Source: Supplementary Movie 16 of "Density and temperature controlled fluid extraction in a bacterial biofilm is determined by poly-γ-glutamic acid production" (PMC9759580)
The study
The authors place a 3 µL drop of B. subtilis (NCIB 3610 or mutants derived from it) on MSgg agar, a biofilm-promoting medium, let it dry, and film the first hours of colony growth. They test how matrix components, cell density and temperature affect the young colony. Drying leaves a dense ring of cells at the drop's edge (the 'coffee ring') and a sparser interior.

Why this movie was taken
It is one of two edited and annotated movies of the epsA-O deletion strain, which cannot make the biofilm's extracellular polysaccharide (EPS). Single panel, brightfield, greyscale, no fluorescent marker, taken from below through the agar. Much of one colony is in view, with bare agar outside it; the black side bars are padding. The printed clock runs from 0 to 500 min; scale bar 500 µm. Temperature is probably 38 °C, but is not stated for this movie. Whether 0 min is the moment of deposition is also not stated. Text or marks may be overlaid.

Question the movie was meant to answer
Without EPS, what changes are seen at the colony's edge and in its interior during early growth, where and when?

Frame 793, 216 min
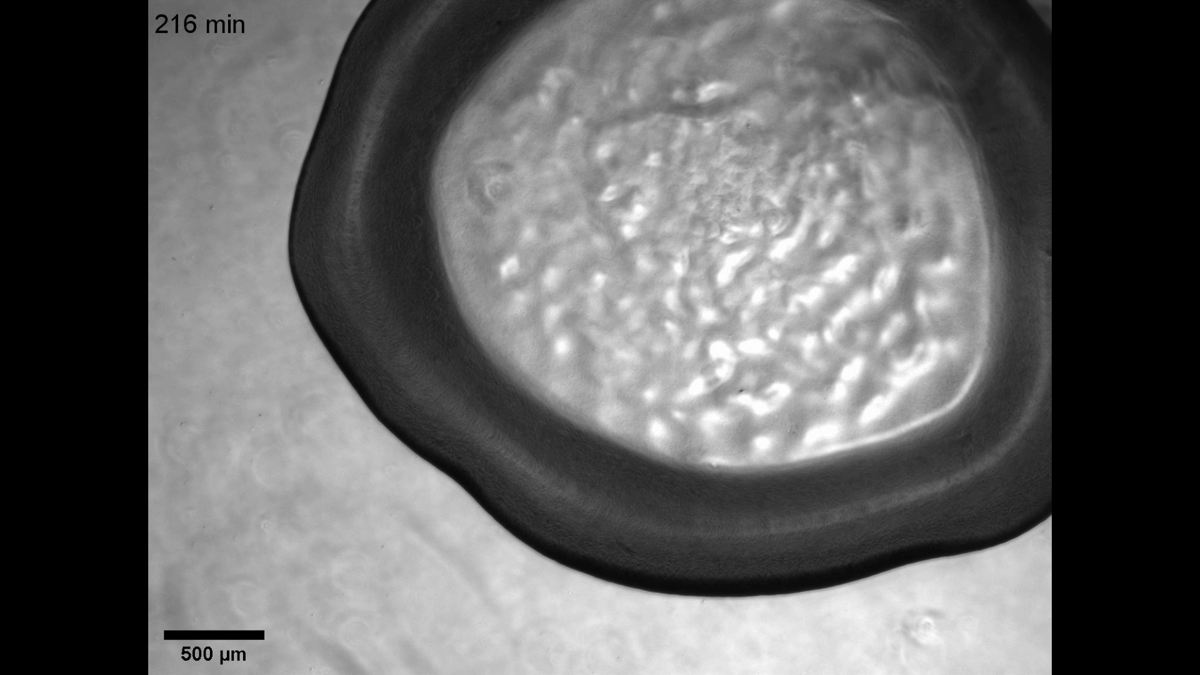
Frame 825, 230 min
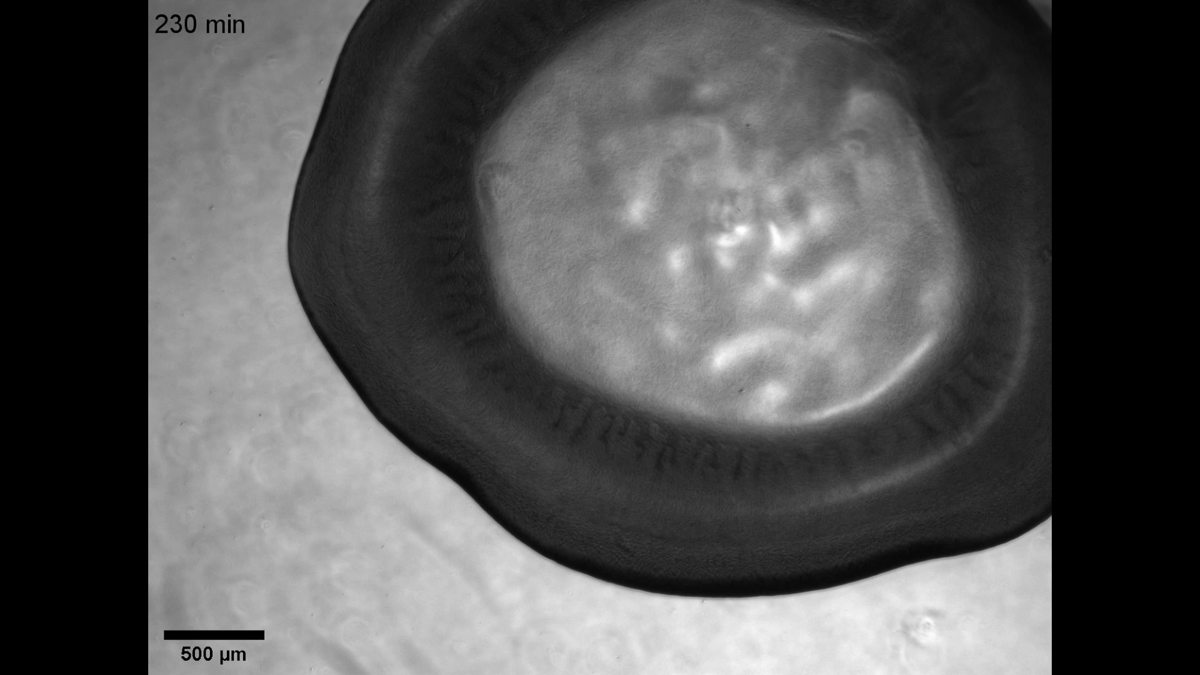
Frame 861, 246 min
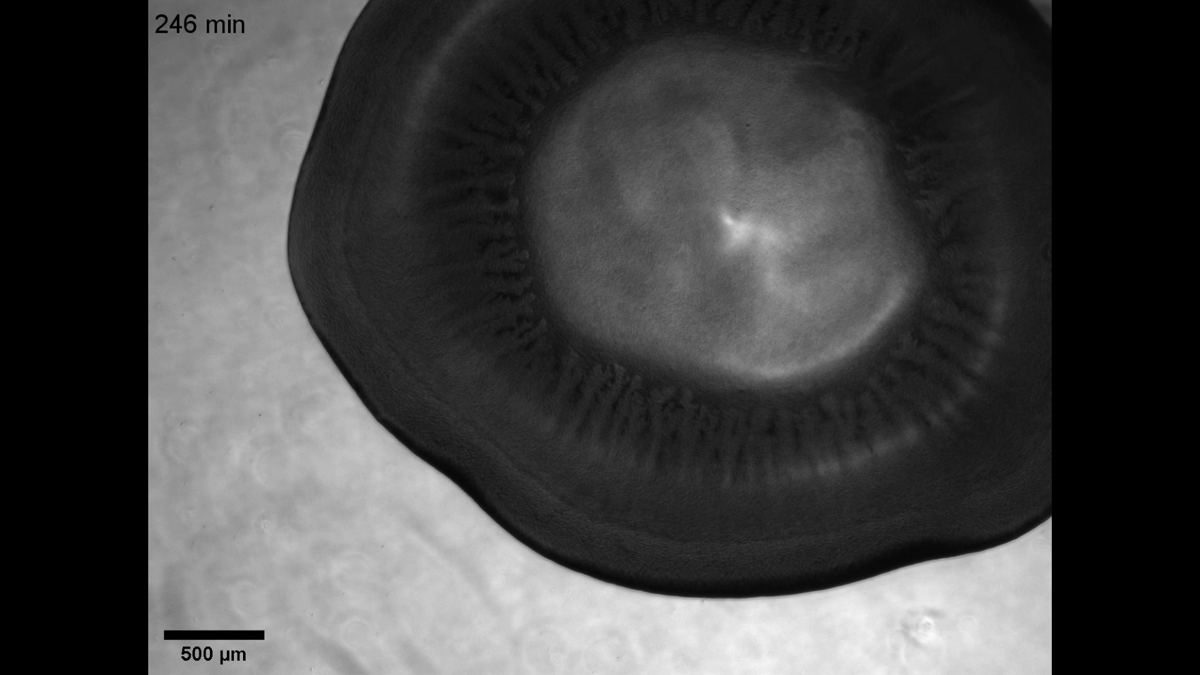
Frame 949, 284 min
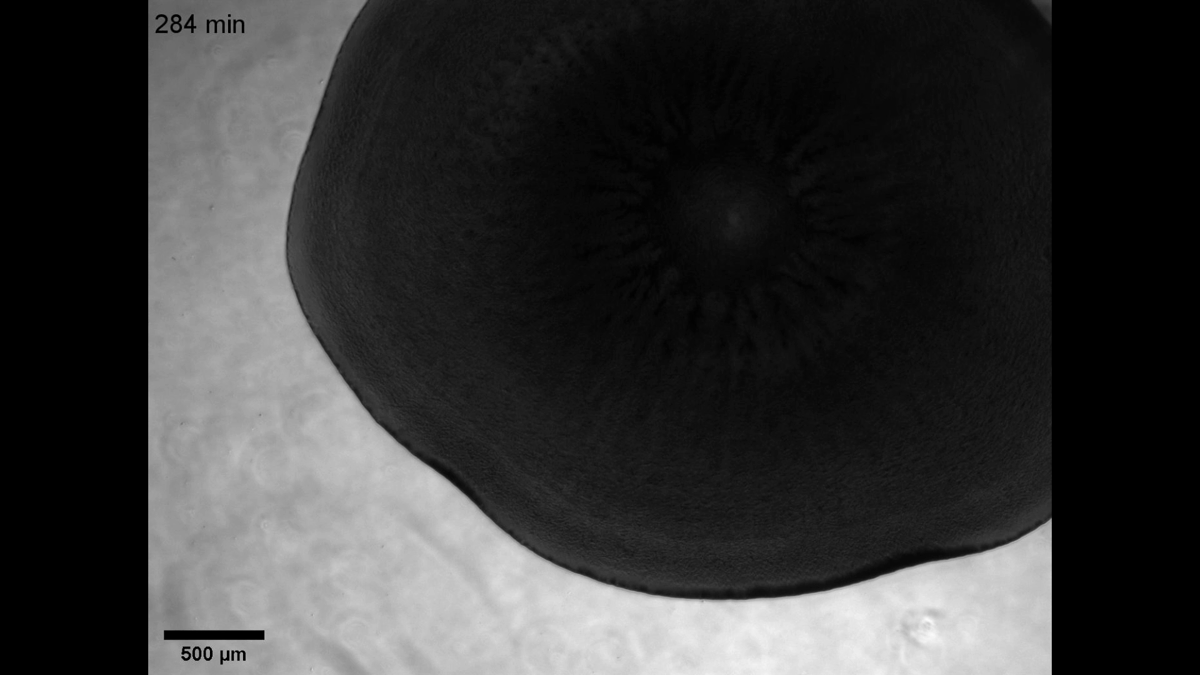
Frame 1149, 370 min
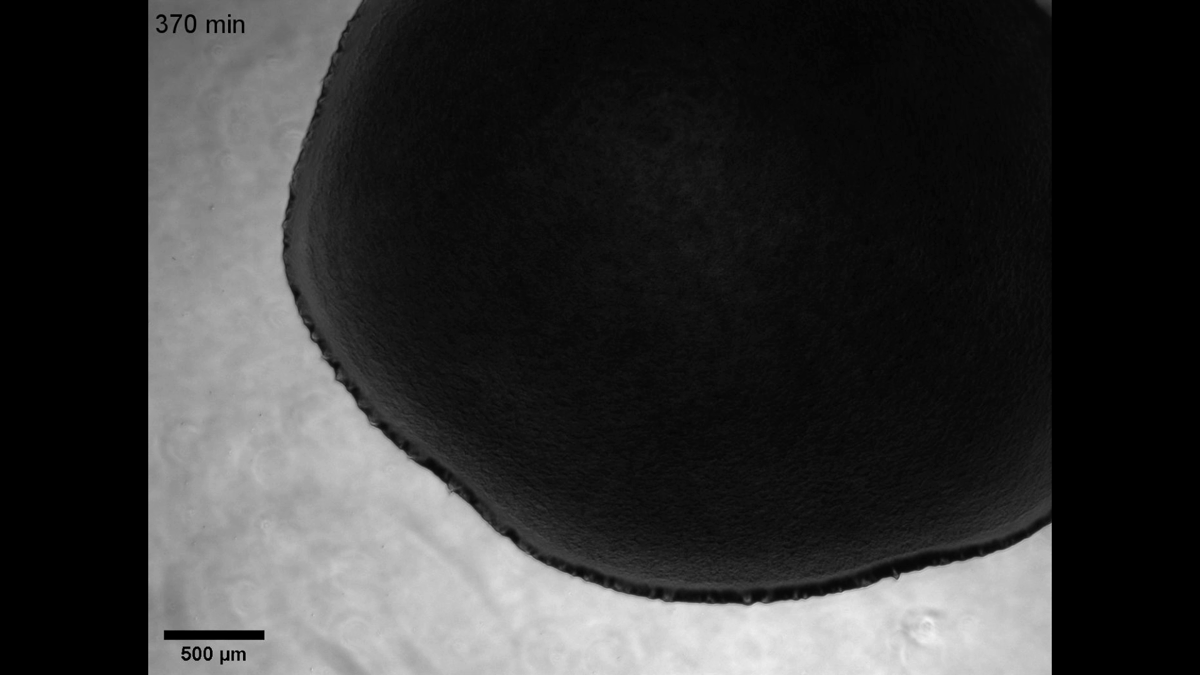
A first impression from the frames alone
Radial streaks form behind a smooth front, so they may not be a simple fingering of that front. At 240-260 min the inner front stays a smooth curve, with a plain dark band between it and the branched, lobed streaks. Classical viscous fingering or contact-line fingering would corrugate the front itself. The pattern may instead arise within the stirred layer, for example through bioconvection-like plumes of oxygen-seeking swimmers, surfactant-driven Marangoni rolls, or collective swimming along depth gradients. The authors' annotated copy calls it a fingering instability; the frames do not identify its mechanism. B. subtilis bioconvection in liquid is known from other work, but whether this layer is deep enough is unknown.

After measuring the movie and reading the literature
Colony streaks form just behind a smooth edge
In one Bacillus subtilis colony lacking the EPS polysaccharide, branching streaks appear about 60-80 µm behind a nearly smooth inward-moving edge and then stay almost in place; a second such colony shows streaks behind its edge too, but there the edge's smoothness could not be measured.

Tests that could not be run come first. Nothing opened gives layer height, flow or viscosity, and no motility, surfactin or aerotaxis mutant in the epsA-O background was available. The cause of the streaks is therefore untested. In the second colony the edge could not be traced well enough to test smoothness.

A colony without EPS floods from its dense rim towards the centre. The first reader saw radial streaks behind a smooth edge and doubted that the edge itself fingers. In the main colony the observation holds. The edge moves at about 15 µm/min. At 5 of 5 times between 234 and 258 min its roughness was 3.4-5.2 µm, while injected 10 µm ripples read 7-8 µm. After about 265 min it roughens and the test weakens. Streak contrast reaches half of its rise 60-80 µm behind the edge at 7 of 7 times. Spacing is irregular, about 115-140 µm. Pale lobes have rounded, branching tips.

The pattern stays behind as the edge moves on: it drifts 1-4 µm/min near the edge and correlates 0.70 after 16 min in the laboratory frame, but about zero in the edge's frame. It has no memory of what lay there before. This makes drifting plumes or swimming streams less likely, though stable plumes and slow surface-tension rolls remain possible.

Movie 18, an independent colony, gives 2 of 2 for streaks behind an edge, and for stronger laboratory-frame than edge-frame correlation (0.48-0.50 against 0.18-0.22 at 8 min), but persistence fades to about 0.3 by 12 min. Several results count against my reading. Its edge is cusped with dark hooks at first, and contrast is then highest at the edge. In the main colony edge shape and streaks are weakly correlated around 220-232 min. Fingering may thus start at the edge and detach from it. Also, activity extends ahead of the bright edge in Movie 18, so that edge may not be the fluid limit. One wild-type colony shows no such streaks by eye.

The paper describes the streaks as fingering of the fluid front and speculates about cells at the fluid/air interface. Its Fig. 3a already draws them outside a rounded core. The lag and the anchored trails are not described in what I read; Movie 8, the Methods and the other figures were not opened.

My reading, inferred: fingering is real but belongs to an internal boundary. The reader placed the pattern correctly; the alternatives to fingering gain no support here. Height profiling with tracers would decide.

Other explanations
1) Fingering that starts at the visible or true fluid front (the paper's reading), about 25%. For: authors' statement; early edge-streak correlation; Movie 18 cusps. Against: 3-5 µm roughness at 234-258 min beside streaks over 100 µm long. The cusp test (r within null) is NOT a valid rejection, because the Movie 18 tracker was caught on dark clumps at those frames.
2) Surface relief or lensing of the wet ridge, about 10%. For: streaks bead the bright crest line. Not testable without height data.
3) Marangoni rolls, about 8%. Slow anchored rolls would fit the persistence; the paper shows srfAA epsA-O keeps its plateau but not whether it has streaks.
4) Bioconvection plumes, about 7%. Similar initial size (130 µm), but published plumes migrate and coarsen in chambers about 500 µm deep or more (PMC12806025). Stable plumes can also form directly at low density there, so persistence alone does not exclude it; layer depth here is unknown.
5) Collective swimming along gradients, under 5%: expected to decorrelate between 2-min frames, but swimming was not measured in the streaks, where texture correlation is about 0.5.
6) Compression or duplicate frames, under 1%: present in a separate colony and AVI file.

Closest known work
Nearest: PMC9759580 (source, opened): same streaks, attributed to the fluid front. What is left as new is narrow: the lag behind a smooth visible edge (1 colony) and trails fixed in the lab frame (2 colonies). PMC12806025 (opened passages): B. subtilis bioconvection plumes start at about 130 µm but migrate, merge and reach about 500 µm spacing in closed chambers. PMC13524836 (opened passages): gamma-PGA swelling ejects cells from biofilms; no fingers in the passages read. Abstracts only: PMC6959979 (outward mixed-species front instability leaving flower patterns), PMC4613199 and PMC4616241 (B. subtilis swarm fluid and surface tension), PMC13048239 and PMC10844239 (non-living viscous fingering).

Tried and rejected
Inheritance from interior clumps: no memory across the front in the main colony or Movie 18 (tracker imperfect). Cusp seeding in Movie 18: suggested by eye, unresolved because edge tracking failed there (R rises from 1490 to 1635 µm at frames 120-128 while the edge moves inward). First main tracker (jumps at 222-230 min) and first Movie 18 tracker were discarded. Movie 18 edge roughness 11-19 µm is against smoothness at face value; it comes from a raw threshold on granular, display-saturated images and I treat it as not comparable, not as support.

